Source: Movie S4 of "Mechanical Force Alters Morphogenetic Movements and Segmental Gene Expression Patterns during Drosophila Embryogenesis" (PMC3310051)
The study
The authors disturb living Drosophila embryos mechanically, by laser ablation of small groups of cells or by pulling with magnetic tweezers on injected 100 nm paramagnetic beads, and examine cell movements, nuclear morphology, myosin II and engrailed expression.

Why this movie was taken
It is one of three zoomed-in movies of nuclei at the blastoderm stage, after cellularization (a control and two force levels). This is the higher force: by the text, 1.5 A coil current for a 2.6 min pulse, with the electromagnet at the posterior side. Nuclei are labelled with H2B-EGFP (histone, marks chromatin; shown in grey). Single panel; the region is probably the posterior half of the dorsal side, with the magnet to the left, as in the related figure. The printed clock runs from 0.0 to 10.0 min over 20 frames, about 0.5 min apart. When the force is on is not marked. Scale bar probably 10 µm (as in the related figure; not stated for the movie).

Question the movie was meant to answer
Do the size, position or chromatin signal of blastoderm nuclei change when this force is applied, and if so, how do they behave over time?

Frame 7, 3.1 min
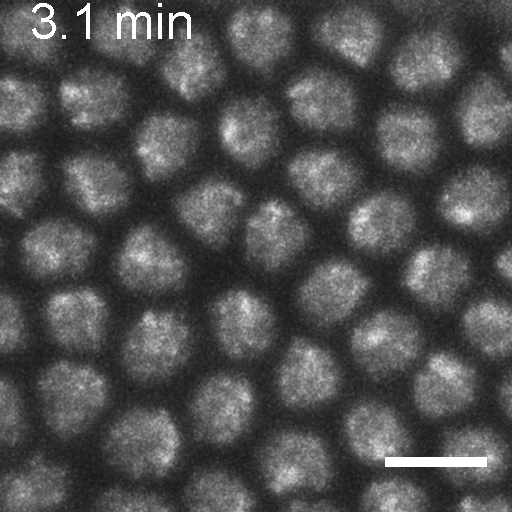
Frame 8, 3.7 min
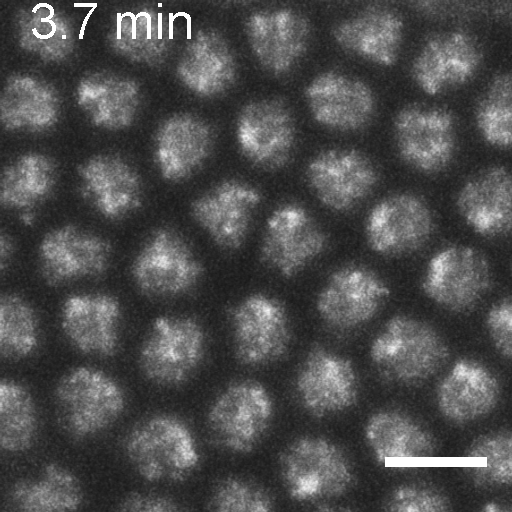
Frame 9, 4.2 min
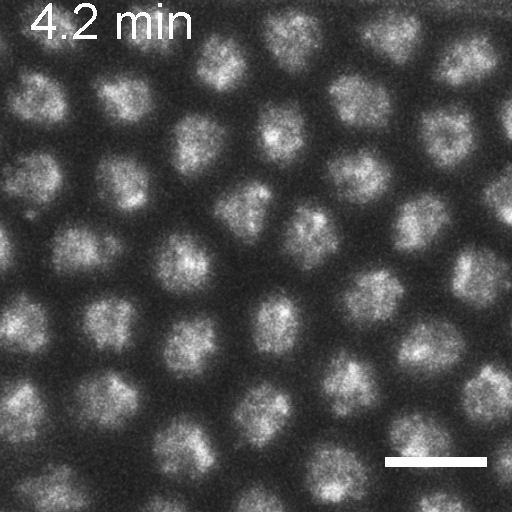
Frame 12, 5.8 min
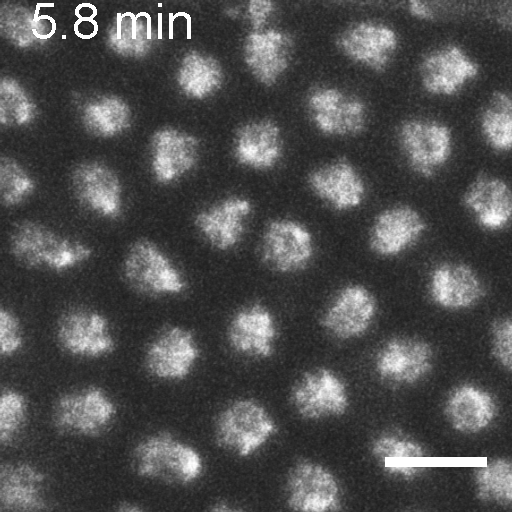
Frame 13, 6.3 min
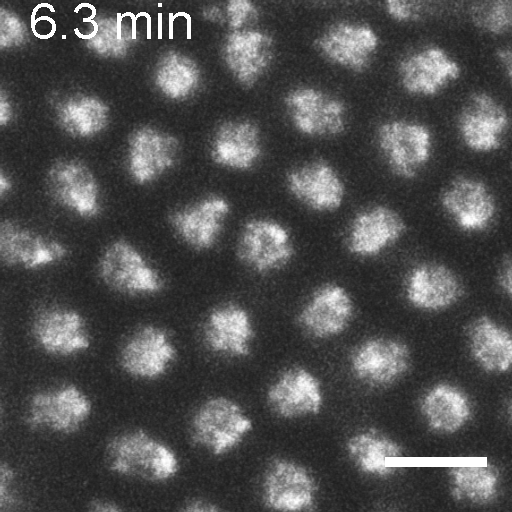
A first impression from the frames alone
Nuclear profiles narrow and brighten within about 3 min and stay that way after the sheet has travelled back. Seen: profiles start narrowing at 3.1 min, are about a quarter narrower by 5.8 min with a brighter H2B-EGFP signal, and do not recover by 10.0 min, although the sheet has returned along its path. Tissue position is therefore reversible while nuclear state is not, and the small state outlasts a single 2.6 min pulse. Inference: a switch-like response of water balance, cytoskeletal cage or chromatin packing could follow a force threshold, since the lower-force movie recovered. Embryo injury or a retained focal shift would also produce a lasting change.

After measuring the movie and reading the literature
Fly embryo nuclei shrink lastingly after strong pull
In one fly embryo given a strong magnet pulse, all 21 nuclei that could be followed throughout shrank in outline by about 30-40% and brightened within about three minutes, then stayed small to the end of the movie although the tissue slid back; the source paper already reports and plots this.

What could not be tested comes first: there are no z-stacks, no envelope marker, no bead-free pulse control, only one higher-force movie, and nothing after 10 min. Nuclear volume, cause and permanence therefore remain open.

The event itself is real in the pixels. Up to about 3 min nuclei are broad. Over the next two to three minutes they narrow and brighten, and then stay so. Of 21 nuclei followed throughout, 21 end below 0.9 of their starting area (median 0.61) and 21 brighten by more than a tenth (median 1.56). A fixed threshold gives 0.70, so 30-40% is a fair range. Background is steady and the plateau is flat. The sheet moves about 8 um right and returns in x, keeping a 2 um sideways offset; spacing hardly changes.

I ran a focus test. Blurring frame 1 weakens nuclear edges, as it should; in the movie edges become stronger in 20 of 20 nuclei, and unchanged relative to contrast. Simple defocus is thus unlikely. A shift to another level of a tapering nucleus is not excluded, and the lower-force movie gives cause for care: a thin line fades at frame 7, before its nuclei shrink, and returns as they recover.

Other results went against a tidy story. Nuclei look clumpy, but texture falls and outlines are no less smooth. Control nuclei also shrink by the same measure, slowly: 12 of 22 below 0.9 by about 10 min and 20 of 22 by the end, although a fixed threshold shows a rise. In the lower-force movie 8 of 8 nuclei shrink, but 3 of 8 are still below 0.9 at the end.

Cause is inference. The tissue moves right, whereas the legend places the magnet on the left, and movement begins before the shaded pulse. Lower-force tissue moves further yet its nuclei change less. Embryo stress fits as well as pulling: ATP loss compacts H2B-EGFP chromatin within 10 min in cultured cells, and the paper calls the higher-force case lethal. But the falling texture does not favour simple condensation. Two currents with one movie each cannot show a switch.

The source paper states 30% irreversible shrinkage with a rise in H2B signal, and plots area and returning displacement in Fig. 3C-D; Fig. 5 shows the later pattern defects. The main finding is therefore not new. What remains as my addition is small: the per-nucleus counts, the blur test, the direction of motion, and the focus-like warning in the lower-force movie. Z-stacks with an envelope marker and bead-free pulsed embryos would decide.

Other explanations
1. Retained focal or level change (22% as main cause). FOR: in lower-force S5 a thin line fades at frame 7 (score 33 -> 14), before median area falls at frame 9, and returns over frames 13-16 as nuclei re-enlarge (pictures); the main movie keeps a 2 um lateral offset and new dim structures enter at the top. AGAINST: brightness up in 21 of 21, edges not blurred in 20 of 20 by raw gradient, with blur as working positive control. Not excluded without z-stacks; the line could also have closed as a fold.
2. Embryo stress or injury: energy, oxygen, osmotic or damage (40%). FOR: ATP loss compacts H2B-EGFP chromatin within 10 min in HeLa cells (PMC3694102); anoxia condenses interphase chromatin in embryos (PMC1343549, a check, citing Foe & Alberts 1985, which I did not open); the paper calls the higher-force case lethal. AGAINST: nothing of the kind was measured here; texture does not become coarser, which true condensation would predict; PMC4635527 found no significant nuclear volume change in ischaemia.
3. Direct mechanical action (30%). FOR: timing with the shaded pulse, stronger effect at higher current. AGAINST: spacing unchanged, onset unrelated to x position, lower-force tissue moves about 250 px and yet 5 of 8 nuclei end above 0.9; motion is rightward, while the legend puts the magnet on the left.
4. Prophase, normal development, display or bleaching (8% together). AGAINST: no division follows, the change is a step unlike the control's slow decline, background is steady. FOR: the control's slow shrinkage shows a developmental component may add.

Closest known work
Nearest: PMC3310051 (opened), same movie and same result; nothing of the main finding is left as new. PMC3694102 (opened, passages): H2B-EGFP HeLa chromatin compacts within 10 min of ATP depletion and reverses; same label and time scale, chemical cause. PMC1343549 (opened, passages): anoxia condenses interphase chromatin in worm embryos; no force. PMC4635527 (opened, passages): reversible compaction in ischaemic cardiomyocytes without significant volume change. PMC12527910 (opened, passages): minute-scale nuclear volume loss in human stem cells, largely reversible chromatin response. PMC5608372 (opened, passages): local hypoxia in fly embryos; no nuclear size in the passages seen. PMC11450824 (search listing only).

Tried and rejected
First line detector on S5 locked on rows of nuclei and was replaced by a path score that separates frames with the visible line early (33-42) from those without (13-20). My earlier wording 'lobed and clumpy' is withdrawn as evidence: solidity and texture do not support it. Gradient away from the magnet: none for timing, weak for final area, not relied on. Background haze as focus gauge: changes in all movies, not decisive. The paper's 10% control change could not be judged: half-max and fixed-threshold measures disagree in sign. In S5 only 8 nuclei could be followed throughout. Searches found no other magnetic pull on fly blastoderm nuclei.

